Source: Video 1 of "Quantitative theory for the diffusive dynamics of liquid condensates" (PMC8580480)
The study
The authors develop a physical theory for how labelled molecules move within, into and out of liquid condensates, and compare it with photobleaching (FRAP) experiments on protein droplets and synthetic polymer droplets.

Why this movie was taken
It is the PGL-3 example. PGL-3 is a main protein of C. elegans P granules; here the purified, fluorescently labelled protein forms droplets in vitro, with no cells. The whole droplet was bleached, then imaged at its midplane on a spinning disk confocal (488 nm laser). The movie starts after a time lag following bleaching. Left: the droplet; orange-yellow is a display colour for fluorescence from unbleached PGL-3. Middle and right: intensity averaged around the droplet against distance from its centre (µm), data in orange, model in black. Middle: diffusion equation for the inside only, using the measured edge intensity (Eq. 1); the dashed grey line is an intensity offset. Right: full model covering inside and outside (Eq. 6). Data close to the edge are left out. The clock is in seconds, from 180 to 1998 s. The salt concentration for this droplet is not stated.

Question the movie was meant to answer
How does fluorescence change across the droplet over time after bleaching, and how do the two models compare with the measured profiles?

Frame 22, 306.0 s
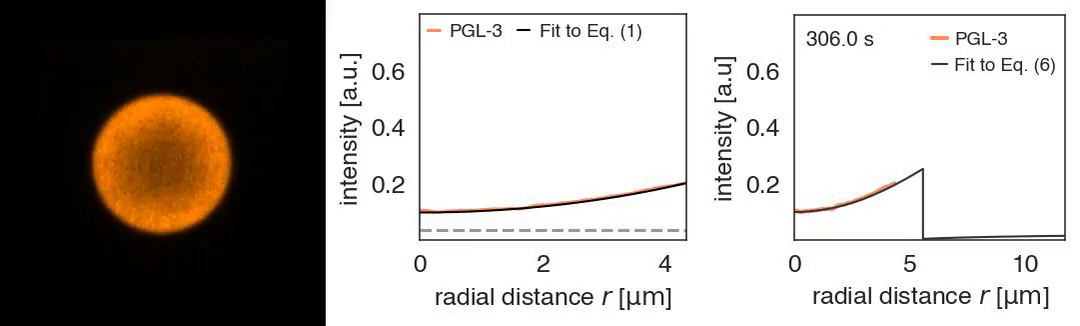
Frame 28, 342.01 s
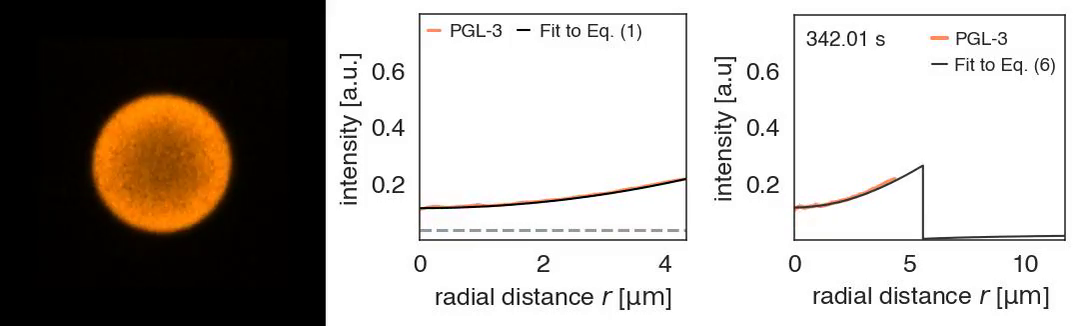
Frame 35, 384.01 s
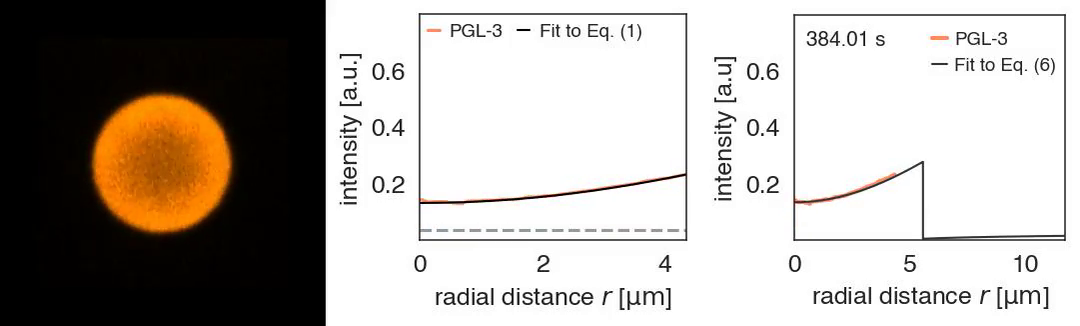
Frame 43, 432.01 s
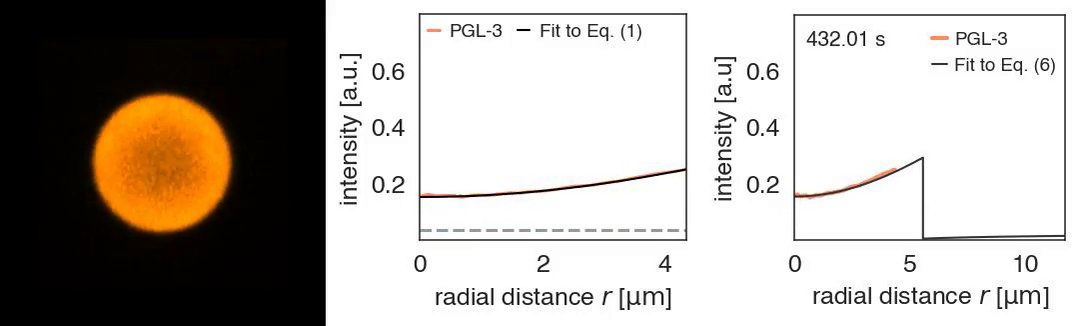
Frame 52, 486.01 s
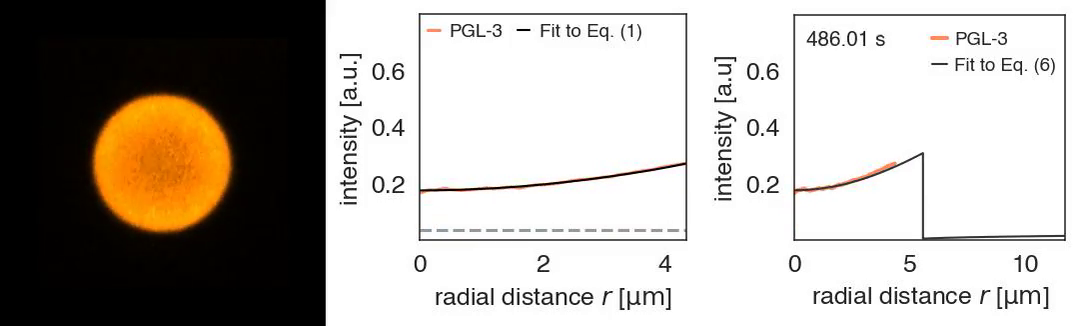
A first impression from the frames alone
Eq. 6 misses in two different ways: too shallow midway, then too high at every radius. Seen: from about 300 s to 1200 s Eq. 6 roughly matches the core but runs low near 4 µm, by about 0.016 at worst. Its inside gradient is therefore shallower than the measured one. It crosses the data near 1400 s and ends nearly 0.02 high at all radii with a similar slope. A single wrong rate would not obviously change sign like this. Inference: real filling saturates more sharply than a droplet in the model's surroundings. A limited or shared pool of unbleached PGL-3, slow bleaching by the imaging light or focus drift could each do this. Eq. 1, which takes the edge as given, keeps fitting, so the late error probably lies in supply rather than internal diffusion. According to the notes, the study's two polymer droplets show the same pattern, which favours a shared cause.

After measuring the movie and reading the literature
Full droplet model refills too steadily
In all three filmed droplets, one per material, the paper's full model is too dim midway through refilling and too bright at the end; assuming the droplet never fully refills, that the imaging light bleaches it slowly, or a weaker preference of the molecules for the droplet would each remove most of the error, and the movies cannot say which is right.

A bleached droplet refills with fluorescent molecules from its surroundings. Eq. 1 is told the edge brightness and tests only movement inside. Eq. 6 must also predict how fast molecules arrive.

The reader's observation is real, in 3 of 3 movies, one droplet each. In PGL-3, Eq. 6 runs about 0.014-0.015 low toward the edge at 600-1000 s while staying close at the core, crosses the data at about 1370-1440 s, and ends 0.010-0.015 too high, against point noise of about 0.002. The two polymer droplets show the same sequence, largest in PLYS/ATP (-0.022, then +0.033). Two details differ from the reader's account: the late CMD/PLYS model is also too steep, and Eq. 1 has small residuals of its own (up to 0.008 in PGL-3, 0.011 in CMD/PLYS).

The cause is untested. There is no unbleached control droplet, no independent partition coefficient P and no raw data, so I can only compare fits.

A sign change does not require two separate errors. One supply rate, fitted by least squares to a curve that saturates differently, gives it as a matter of course; my two-domain model with complete refilling does so. The same code matches the published Eq. 6 curves with a final level of 0.97-0.99 of pre-bleach.

At the displayed P, letting that level float removes the pattern in all three, at 0.79, 0.72 and 0.76. Freeing internal diffusion barely helps. This supports the reader's view that the fault is in supply or signal loss.

The result against a low ceiling is equally plain. At lower P it is not needed in 2 of 3 droplets: PGL-3 at P=10 and CMD/PLYS at P=3 fit as well with complete refilling. Those fits are still slightly worse than a free ceiling at the displayed P, and free-P optima need outside diffusion below the paper's assumed range. A closed pool of 3-5 droplet radii, or imaging bleaching of 0.03-0.05% per frame, works about as well as a lower ceiling. A simple coverslip correction is too weak. In Video 2 a faint neighbour brightens with the droplet, which hints at bleached surroundings but may be stray light.

The paper plots the mismatch in Figure 4b-d without remarking on it. It reports good agreement, yet names neighbours, coverslip and uneven dilute-phase bleaching as influences and leaves imaging bleaching uncorrected. Bleaching during capture as a cause of apparently incomplete recovery is known (PMC3415426). What is left as new is the measured residual and what removes it. At the displayed P, inferred D_out would rise 1.7-2.6 fold (inference), but the authors already warn against absolute values.

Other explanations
(1) Imaging bleaching, about 0.35. For: a loss of 0.026%, 0.037%, 0.051% per frame (7%, 11%, 12% over the movies) fits nearly as well as a lowered ceiling in 3 of 3 (rms 0.0031/0.0035/0.0059); frame counts are similar (304, 301, 251). Against: Methods call it minimal, though uncorrected. (2) Bleached, limited or shared surroundings, about 0.3. For: a no-flux domain of 4.9R, 3.3R, 3.0R fits as well (0.0031/0.0027/0.0060); paper admits inhomogeneous dilute bleaching and droplet spacings of about one droplet size; in Video 2 a faint neighbour and background brighten with the droplet (visual, 1 movie; stray light and display clipping not excluded). Against: a closed domain suits bleached neighbours, whereas unbleached ones would add supply (Figure 3). (3) P too high in the displayed fit, about 0.25. For: lower P with A=1 removes much of the misfit (see above; free-P optima 14.5, 7.9, 2.2). Against: still slightly worse than free A in 3 of 3, and the authors already call their P higher than expected only for realistic D_out; the low-P optima need D_out of 0.05, 4.1, 0.42 um2/s, where the paper assumes >10. (4) Coverslip alone, about 0.05: crude 1D half-space correction helps little (0.0065 to 0.0054, 0.0069 to 0.0057, 0.0139 to 0.0121); 3D geometry not solved. (5) Axial drift or normalisation error, about 0.05: not tested. Unbleached neighbours that run down and interface resistance were not modelled.

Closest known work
PMC8580480 (opened): same data and curves; names candidate causes, does not report the residual pattern. PMC3415426 (opened, passages): nearest known outside the source; imaging bleaching can lower the recovery level and imitate an immobile fraction; not condensates. PMC11424094 and PMC13645380 (opened, passages): condensate exchange models citing this paper; the passages found do not discuss this misfit. Taylor 2019 (PMC6818185) is not in the open collection, so not read. PMC9758202 seen in search results only. Left as new: the size and sign-changing course of the Eq. 6 residual in 3 of 3 droplets, and which single added parameter removes it.

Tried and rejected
Wrong D_in (freeing it barely helps). Coverslip as a 1D area correction (insufficient). Lateral drift or radius change (not seen). A simpler quasi-steady edge model gave ceilings of 0.70, 0.66, 0.70, but returned 0.85, 0.79, 0.83 for the Eq. 6 curves themselves, so it reads too low and was set aside. Fitted to the Eq. 6 curves, D_in comes out 4-15% above that from the data, a limit of my digitising or a small D_in difference. With lag free, the CMD/PLYS free-A fit reached an unphysical negative starting level (-0.09, lag 2.4 s), so the lag was fixed to the clock. PGL-3 with P=3 and A free ran to A=9.2, not meaningful. Dilute-phase brightness in the images is unusable for numbers (compression, clipping, halo). P for PGL-3 is imprecise because the outside line is only 3-4 pixels high, so P was scanned.

